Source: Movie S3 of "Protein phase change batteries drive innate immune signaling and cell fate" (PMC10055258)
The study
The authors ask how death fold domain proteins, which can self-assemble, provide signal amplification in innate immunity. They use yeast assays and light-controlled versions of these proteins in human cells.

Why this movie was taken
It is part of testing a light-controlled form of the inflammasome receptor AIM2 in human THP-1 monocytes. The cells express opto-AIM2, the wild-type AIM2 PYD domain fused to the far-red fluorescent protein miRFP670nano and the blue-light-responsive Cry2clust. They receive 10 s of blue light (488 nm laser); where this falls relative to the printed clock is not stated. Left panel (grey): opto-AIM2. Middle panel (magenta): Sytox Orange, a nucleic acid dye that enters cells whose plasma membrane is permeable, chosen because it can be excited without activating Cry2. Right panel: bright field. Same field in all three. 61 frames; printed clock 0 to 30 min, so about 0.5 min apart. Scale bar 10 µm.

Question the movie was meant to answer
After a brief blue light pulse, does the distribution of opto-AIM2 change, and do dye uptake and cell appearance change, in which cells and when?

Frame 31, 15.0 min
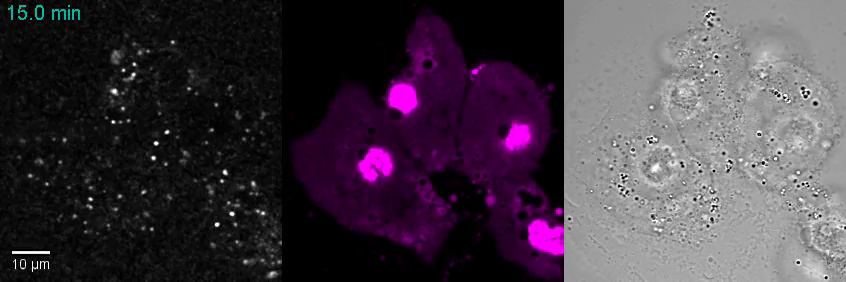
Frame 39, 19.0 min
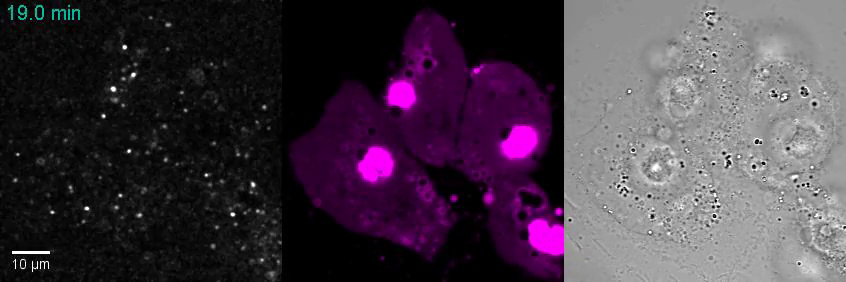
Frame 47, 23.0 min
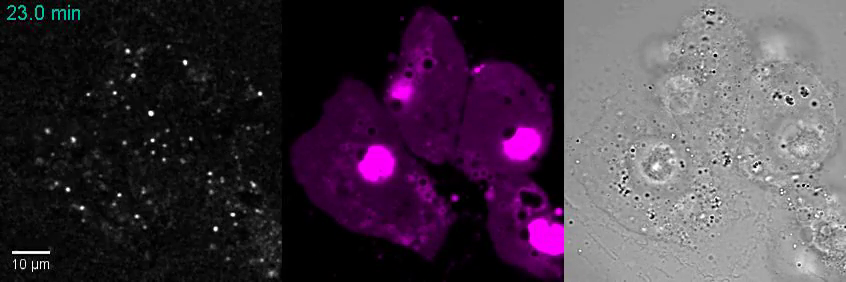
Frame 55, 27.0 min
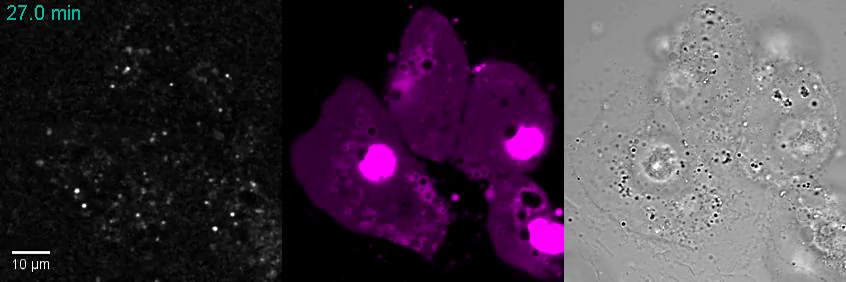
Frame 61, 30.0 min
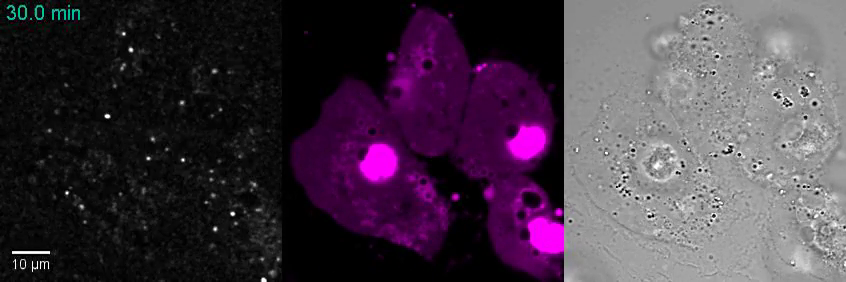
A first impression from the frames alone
The first nucleus to stain later loses its Sytox signal, leaving a ghost-like ring while neighbouring nuclei stay saturated. Seen: the upper nucleus is saturated from about 10 min. It shrinks and blurs from 21 min and is a dim patch by 25-27 min. Its bright-field ring persists, but with little inner texture. The other nuclei stay saturated and the cytoplasm does not brighten, so global bleaching or dye loss is unlikely. It fades about 15.5 min after its own dye entry. A fixed post-permeabilisation clock would put the lower-left nucleus at about 22 min and the right-hand nucleus at about 23.5 min, yet neither fades by 30 min. Inference: nuclease digestion, chromatin escape, or upward extrusion of the nucleus. The nucleus slides along the cell edge and blurs, so leaving the focal plane is an equally good explanation.

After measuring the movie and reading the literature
Dead cell's nucleus probably drifts out of focus
In one of four dye-filled nuclei of light-killed immune cells, the DNA stain fades over about five minutes, more likely because that nucleus shifts out of the thin optical slice being imaged than because its DNA is destroyed, though a single slice cannot prove it.

One limit comes first: there is no z-stack, so nobody can see from this movie whether the nucleus moved up or lost its DNA. This concerns 1 of 4 stained nuclei in one movie.

When these THP-1 cells die their nuclei fill with Sytox and condense. The upper cell's nucleus stains first, and the first reader noticed that it later disappears while its neighbours stay bright. That is real. Its bright area falls from 762 px at 21 min to 186 at 30 min; the other three grow slightly and overall dye signal rises. Bleaching and dye loss are excluded. The 'persisting ring' is weaker than described: outline and texture fade and shift.

The nucleus was already moving, about 4 µm along the cell edge between 10 and 21 min. The fade then starts with an abrupt local change between 21.0 and 21.5 min that the lower-left nucleus does not share. Shifting the image hardly restores the match (0.58), but shifting and blurring it does better (0.70), while blurring makes the preceding pair worse. That is what a loss of focus would do, although 0.70 leaves part of the change unexplained.

The stained spot also contracts, from a half-height radius of 12-13 px to 7-11.5 px whatever background is assumed. DNA digested evenly in place would keep its outline, and chromatin spilling sideways would spread. The cytoplasm gains no more stain than before or than next door. The microscope was a confocal with a high-aperture lens, so a few µm would suffice.

Some measurements go against me. The absolute edge width does not grow, the apparent softening disappears if the local background is set high, and another nucleus with a similarly soft edge does not fade. I therefore lower focus loss to about 65%. Rupture or expulsion upward, and uneven nuclease digestion, remain possible. The reader's timing comparison cannot decide between them.

The paper does not mention the event. Figure 4D stops at 9 min, and 4C averages the signal, with only a slight flattening near 21 min that I cannot tie to this nucleus. Nuclear rounding and condensation in pyroptosis are known, H2B was not released within 3 h elsewhere, and THP-1 DNA release reported elsewhere expands the stained area over hours. The F27G movie has no filled dead cells, so it is no test. The practical lesson is modest: a single-plane dye trace can fall without DNA having been lost.

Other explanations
A. Rupture with chromatin leaving above the plane or into medium (about 15%). For: abrupt bright-field pattern change that neither shift nor blur fully explains; macrophage DNA release is known. Against: the spot contracts, no cytoplasmic gain, background above the cell about 0. Out-of-plane release is not excluded.

B. Nuclease digestion in place (about 10%). For: absolute edge width is unchanged and the softening is background-dependent; bright-field texture is also lost. Against: half-height radius falls at every background tried, whereas uniform dimming keeps it; 3 of 4 dead nuclei do not fade. Uneven digestion from the rim could still shrink the spot. Neighbours stained only 1.5-3 min later, so the first reader's timing argument rests on one nucleus.

C. Extrusion of the intact nucleus from the corpse (about 8%); one plane cannot distinguish this from rising inside it. For: it lies at the cell margin and moves. Against: no detached stained body seen.

D. Bleaching, dye loss, whole-field focus drift, display scaling (about 2%). Against: other nuclei stay clipped and sharp, panel mean rises, drift at most about 1 px.

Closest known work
NEAREST: PMC6294780 (opened), live spinning-disk imaging of pyroptotic mouse macrophages; nuclei round and condense around Sytox entry. Same: rounding and shrinkage. Differs: Sytox shown as maximum projections, which would hide a focus loss; no later vanishing in the passages read. Left as new: only the late fading of 1 nucleus, which is probably optical.

PMC10611922 (opened): H2B and other organelle proteins are not released from pyroptotic cells within 3 h; population assay, argues against early chromatin loss.

PMC8732379 (opened): THP-1, Sytox Orange time-lapse; nuclear swelling, permeabilisation, then DNA spreading over hours. Differs: other trigger, slower, area expands.

PMC12350110 (opened): nuclear DNA extruded through gasdermin D pores in viable macrophages. Differs: cytoplasmic DNA puncta.

PMC10042736 (opened): Padi4-dependent nuclear expulsion in apoptotic tumour cells with rapid chromatin area increase. Differs: contraction here.

Searches in checks (titles and openings only) showed no report of one pyroptotic nucleus losing Sytox within minutes.

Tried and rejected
Rejected: general bleaching, dye loss and whole-field drift; chromatin leaking into the same cell's cytoplasm.

Weakened on re-check: my first claim that the edge widens. Absolute 20-80% width is unchanged and normalised softening vanishes at a high background. The raw gradient drop from 24 to 6 partly reflects lower amplitude. My first description of a two-pixel jump was too simple: shifting restores correlation only to 0.58.

Low weight: fine/medium detail ratio in the right nucleus is noisy, 0.83-1.14. Tracking a vacuole and bright-field blobs as focus references failed, because the minimum search jumped between objects and the upper-left blob fluctuated; one nearby vacuole's dark hole became shallower (24 to 68-71). The toy sphere uses guessed blur values. LL and R early profiles are too speckled for edge widths. Removing speckle with a median filter left the upper nucleus radii unchanged: 12.7-13.0 early, 8.0-9.7 late.

